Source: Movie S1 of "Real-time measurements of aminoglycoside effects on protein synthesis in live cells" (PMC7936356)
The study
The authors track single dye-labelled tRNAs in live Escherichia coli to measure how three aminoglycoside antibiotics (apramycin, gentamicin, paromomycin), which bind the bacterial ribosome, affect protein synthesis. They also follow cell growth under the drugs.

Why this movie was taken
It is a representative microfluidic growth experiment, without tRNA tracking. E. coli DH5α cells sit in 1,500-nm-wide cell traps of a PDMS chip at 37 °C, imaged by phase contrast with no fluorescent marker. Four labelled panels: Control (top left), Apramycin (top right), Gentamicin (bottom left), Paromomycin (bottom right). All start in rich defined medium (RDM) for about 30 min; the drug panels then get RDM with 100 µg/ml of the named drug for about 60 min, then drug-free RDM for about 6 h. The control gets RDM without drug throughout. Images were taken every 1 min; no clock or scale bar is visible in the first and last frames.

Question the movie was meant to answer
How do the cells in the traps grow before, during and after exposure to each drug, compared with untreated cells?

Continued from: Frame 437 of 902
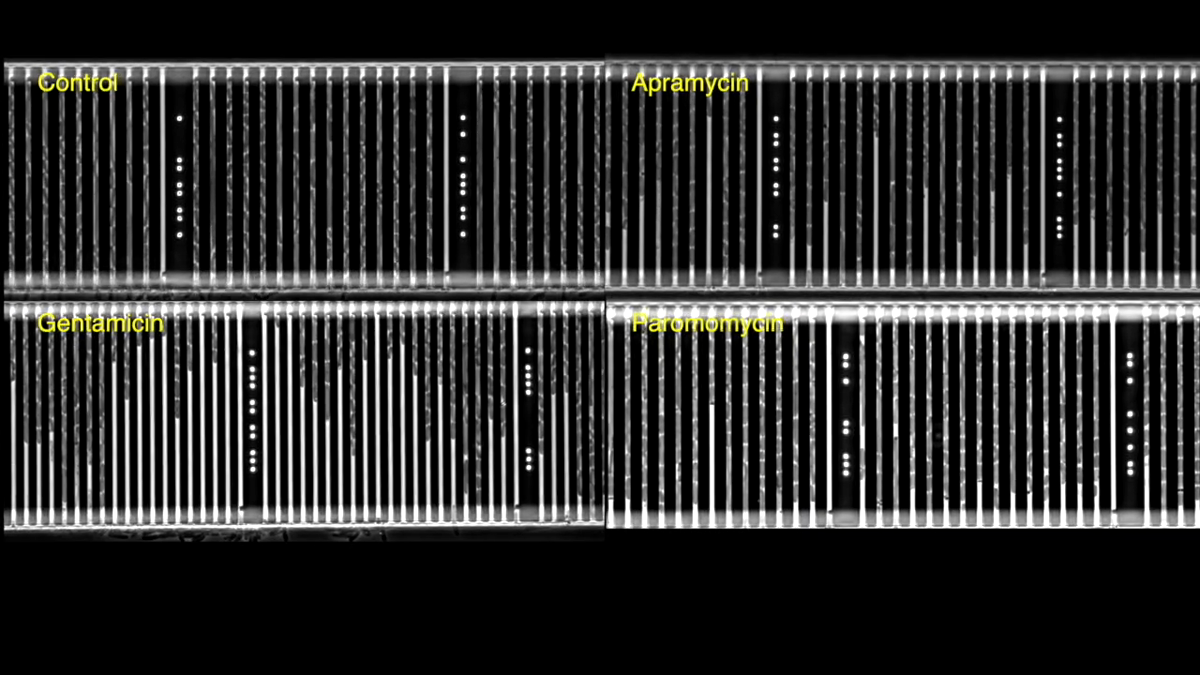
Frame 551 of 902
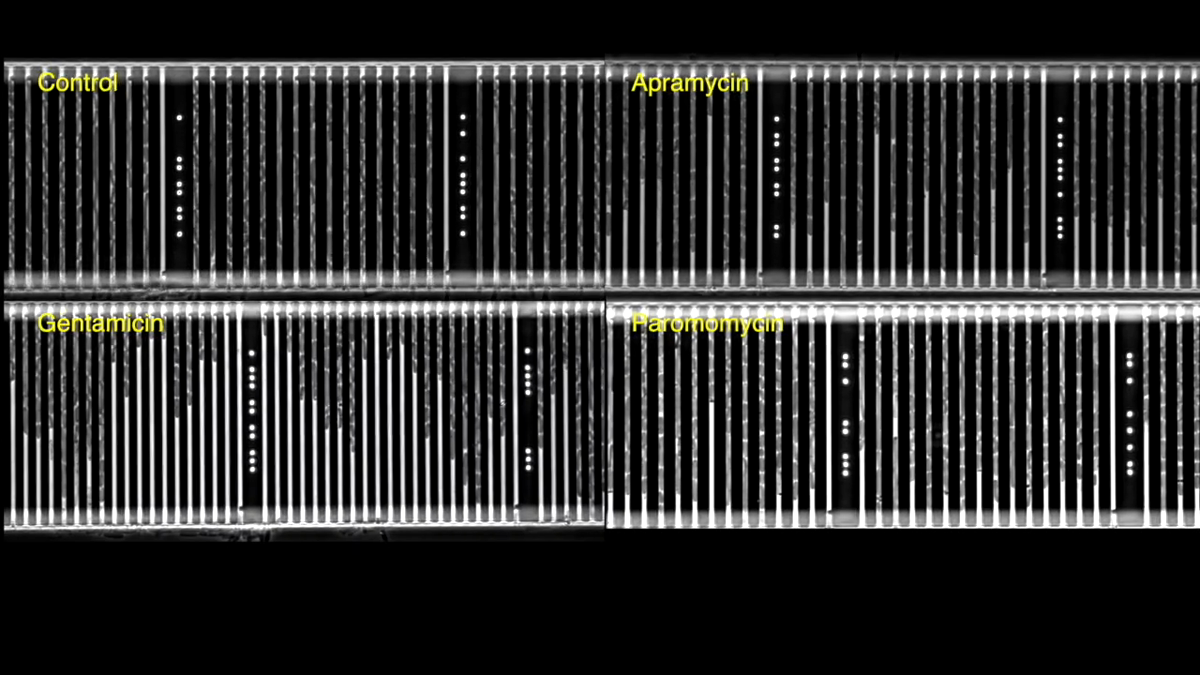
The drug-treated lineages still show no sustained elongation nearly 3 h after the apparent washout, if frames are 30 s apart, so drug-free RDM has not restored measurable growth. Several gentamicin columns do lengthen, but in single jumps followed by a hold: three near-empty or short columns gain cells together around frame 487, another advances near frame 509, and two neighbours reach a shared front near frame 545, one nearly doubling. Recovering cells would push their fronts forward steadily, so these cells were probably carried in from the channel, with debris at one new front. Whether the newcomers can grow is untested.

The arrested rods themselves continue to contract, by about 2–3% of column length in each drug panel over this interval. Apramycin columns are far from static: of those with an open gap, about 7 in 17 lose clear stretches, and a few paromomycin columns do too, one by a large block near frame 489. None of this space is regained by growth. Retained drug or lasting damage both remain possible, and static rods could be dormant or dead.

Control traps stay largely full, but about 12 of 31 no longer move. The others turn over at nearly their early speed, so fullness alone does not show growth.

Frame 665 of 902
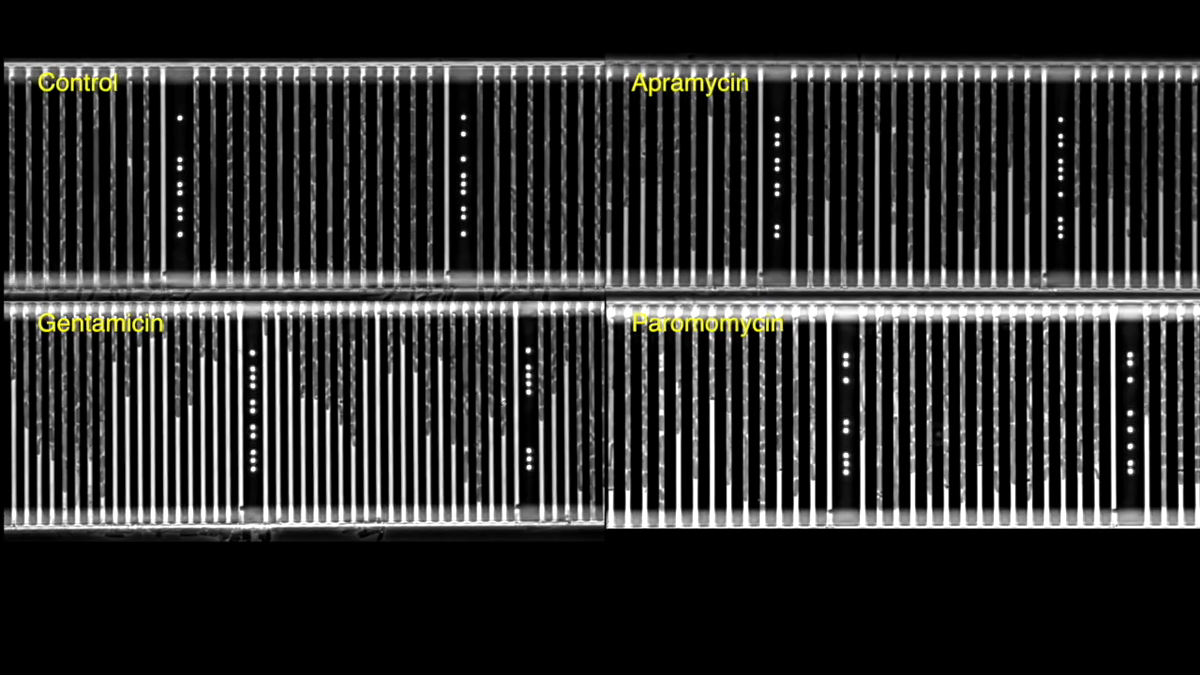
The drug-treated lineages remain arrested through roughly another 57 min at 30 s per frame, so nearly 4 h after the apparent washout their ribosomes still do not support growth enough to refill the traps. Most gentamicin fronts and about half the apramycin fronts change little, while a few columns lose whole stretches. Paromomycin columns contract most, typically by about 3%, and the long-gapped one draws back slightly as well.

One paromomycin column retreats from its open end in three steps, near frames 563, 639 and 653, probably through loss of rods that are not replaced. The column beside the marker pillar also draws back, without any lasting advance, so there is no sign of recovery there. One gentamicin column gains about a rod's length in a single step near frame 637, again probably by a cell arriving, since its existing boundaries do not spread.

About 13 of 31 control lineages are static by now, whereas a similar number still push cells out at their early pace. A healthy lineage can therefore still grow in this device at this time, and no drug-treated one is seen to. Persistent drug binding or lasting damage still fits best, without showing whether the intact rods are alive.

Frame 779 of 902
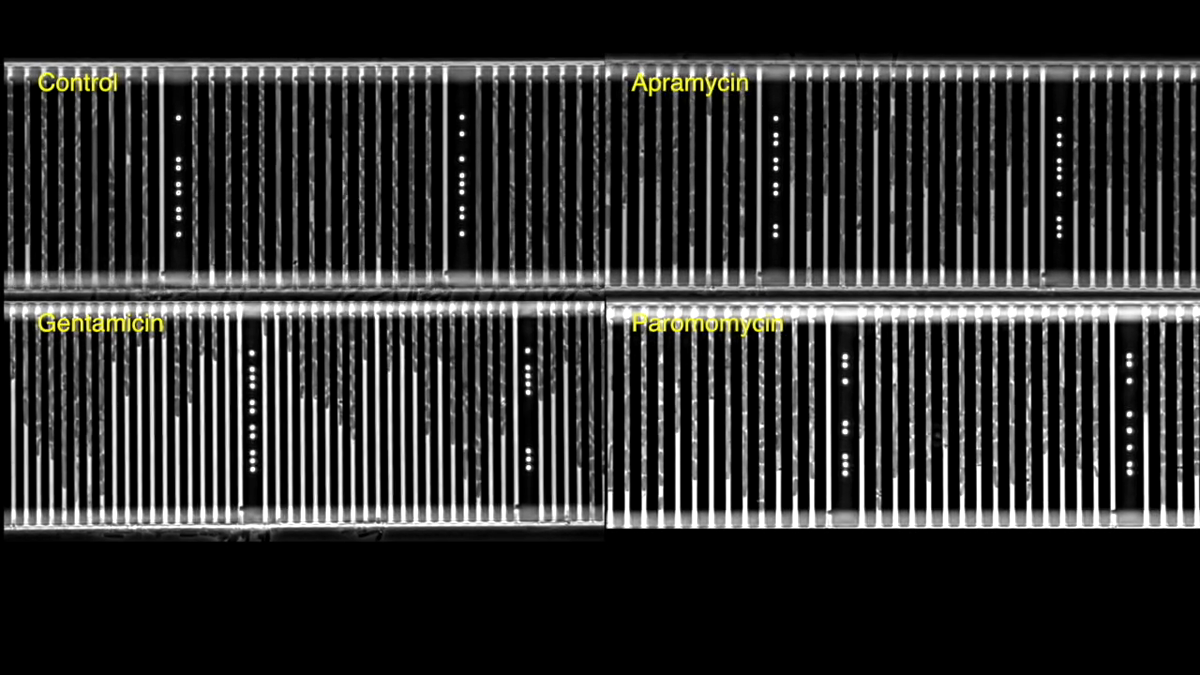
The drug-treated lineages still make too little new biomass to refill their traps. At 30 s per frame about another 57 min passed, bringing the drug-free phase to nearly 5 h by frame count. Most surviving gentamicin fronts hold, but two columns lose a block near frames 725–735, and about half the gapped apramycin columns shorten by more than a trace.

Paromomycin cells change most, also by loss. One column drops abruptly between frames 689 and 695, another shortens over about frames 689–707, and a third loses about a quarter of its length in steps between about frames 743 and 773. A fourth draws in more gradually, which fits shrinkage or tighter packing, perhaps with some loss. Since many other columns hold still at those moments, the abrupt losses were probably local washout, although lysis at the open end cannot be ruled out. None of these spaces is regained by growth.

Such losses show that the arrested rods fail to replace departing cells. Retained drug or irreversible damage could explain this; intact outlines still do not tell dormant cells from dead ones. Nearly half the control lineages are now static too, while most of the rest keep turning over at their early speed.

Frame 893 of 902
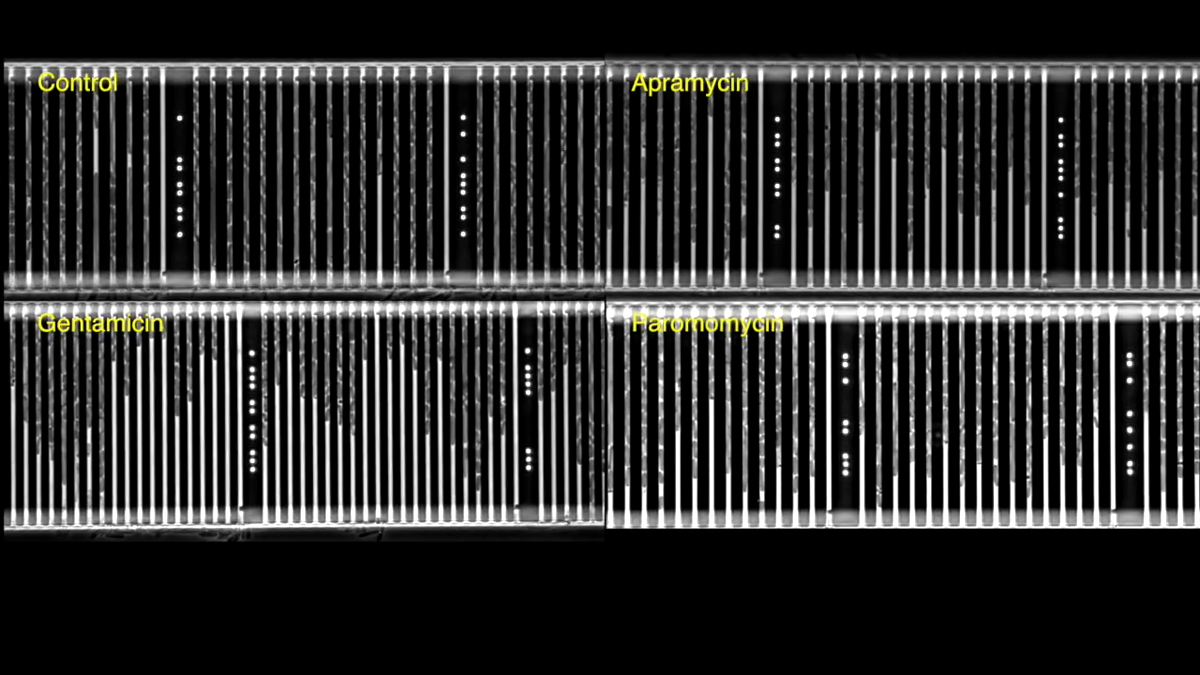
Some untreated cells still make enough protein to repopulate a trap, while the drug-treated cells still fail to fill theirs. One control lineage beside a marker pillar, long static, is expelled almost completely by frame 803. Cells then arrive in steps over the next few minutes, elongate smoothly between further jumps near frames 817 and 841, and fill the trap by about frame 850. So the new occupants, probably carried in from the channel, can grow where the old lineage no longer did; much of the filling is arrival.

The control is clearly not uniform. About 14 of 31 lineages are static, and a similar number still push cells outward at the early pace. An internal gap that opens near frame 805 in one static column stays open, and another static column loses roughly half its length near frame 875.

Most gentamicin and paromomycin fronts hold, though one paromomycin column loses two blocks and several apramycin columns shorten, one by about two-thirds of its length near the end. Beside the gentamicin pillar, one nearly empty trap gains a long column and its neighbour lengthens near frame 877, probably by cells carried in.

By frame count, arrest has lasted nearly 6 h after washout, making a simple recovery lag unlikely. Persistent ribosome binding, misread-protein damage or death remain possible, and late regrowth by rare survivors is not excluded.

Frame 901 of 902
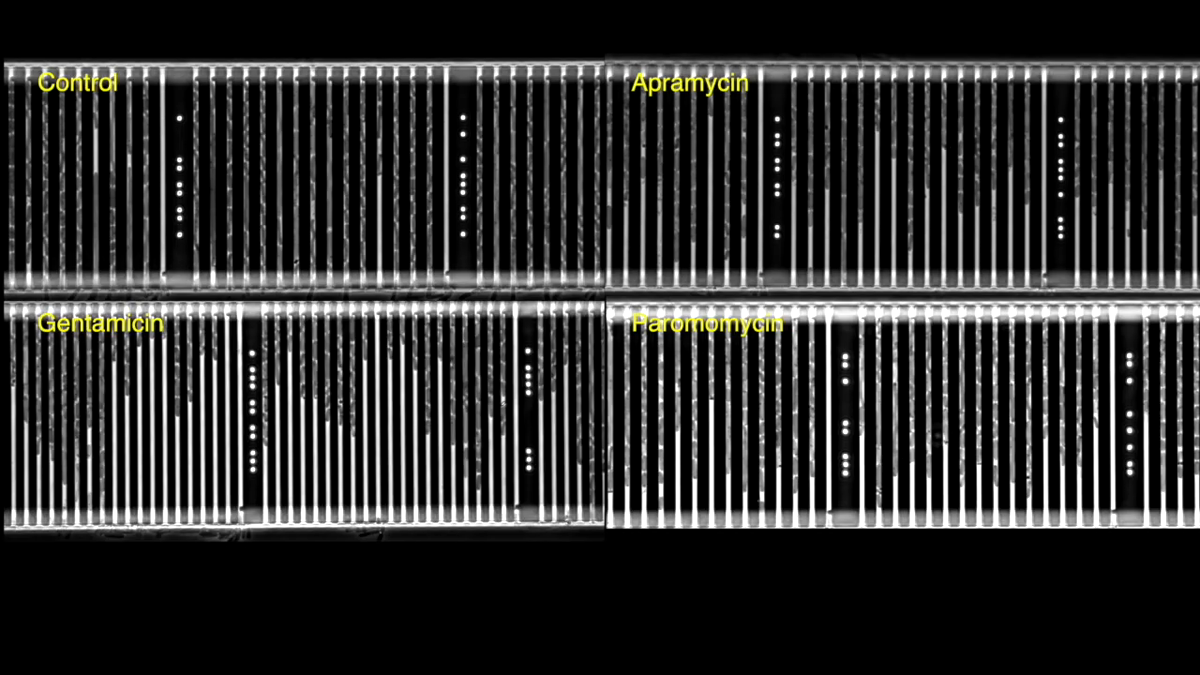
The drug-treated lineages end the movie still arrested. Over these 8 frames (about 4 min at 30 s per frame) their cells show no outward movement in any panel; the only clear change in the measurable apramycin and paromomycin fronts is one apramycin column that loses a little at its open end. The paromomycin rods keep the same boundaries, so there is no sign of elongation or division inside the chains either. This interval is too short to show slow recovery, but it matches the preceding hours.

The control qualifies the comparison. Its column recently cut to about half length also holds its front, although growth at the early pace would have lengthened it by about 8%, and its internal gap stays open. These belong to the nearly half of untreated lineages that have become static, while most others still push cells out.

Across the movie, all populations grew before the drug, and growth faded within about 20–50 min of its apparent arrival and never resumed measurably after washout. Retained drug, lasting damage to protein synthesis, or death could explain this. Intact rods cannot distinguish these, nor can the stray cell losses rank the drugs.

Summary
*E. coli* cells convert RDM nutrients into protein and envelope through their ribosomes, so each trapped lineage elongates, divides and pushes surplus cells out. The 902 frames over about 7.5 h fit one image per minute with each image probably shown twice, so about 30 s per frame; imaging also seems to have paused for about 10 min at the first medium switch.

All four populations looked similar at the start and grew at about the same pace to frame 63 (about 31 min), doubling roughly every 35–40 min. After the drug switch, elongation faded in almost every treated trap: gentamicin cells were at about half speed within 5 min and near zero by about frame 105, apramycin and paromomycin cells at half speed after 8–10 min and near zero by about frames 125–165. Near the planned washout (frames 185–189) about half the gentamicin traps abruptly lost most of their cells, probably to flow, and apramycin traps lost fewer. The survivors, mostly intact rods, did not elongate through frame 901, nearly 6 h later; their columns slowly contracted. Control lineages split: by the end about 14 of 31 had become static, while a similar number still turned over at the early speed.

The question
Before drug, all populations grew alike. During exposure growth faded and stopped in all three drug panels, and after washout no treated lineage resumed measurably. The movie answers this clearly: frames 1–63 show growth, 65–165 its decline, and 197–901 the lack of recovery. Only 2 of 31 control traps were static when the drug arrest set in, so the drug effect stands out then. Free space in gentamicin and apramycin traps shows that crowding was not the limit.

Later the comparison is weaker, because many control lineages also stopped. Gentamicin stopped cells soonest, but one chip per drug and unknown arrival times prevent ranking. Abrupt gains in gentamicin traps look like cells carried in, not recovery. Intact rods may be dormant or dead, slow or rare recovery cannot be excluded, and protein synthesis was not measured.

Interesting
1. Arrested columns contract for hours, with boundaries drawing together by about 2–3% per 57 min in apramycin and paromomycin and about 1% in gentamicin. Rods may lose turgor or leak; kanamycin-treated *E. coli* take up propidium iodide in other work [PMC7406350]. Closer packing is possible. Confidence: high in the contraction, low in its cause. Segment single rods at higher magnification with propidium iodide and a membrane-potential dye.

2. Growth fades over 20–50 min, faster under gentamicin. This could reflect uptake, or elongation continuing while translation falls, or different drug arrival in each chip. Confidence: high in the gradual decline, low in the cause of the drug difference. Add a flow tracer, then compare labelled-drug uptake, nascent protein synthesis and elongation in the same cells.

3. Untreated lineages stop one by one, from about 2 of 31 at frame 123 to 14 of 31 near the end, while others keep their early speed. Jamming or wall friction could do this; in very long PDMS channels friction can halt elongation [PMC5938360]. Ageing, light or injury are alternatives. When one static lineage was expelled, newcomers grew in the same trap, so that trap itself could still support growth. Confidence: high in the stalling, low in its cause. Vary trap length, light dose and flow, and test whether released cells regrow.

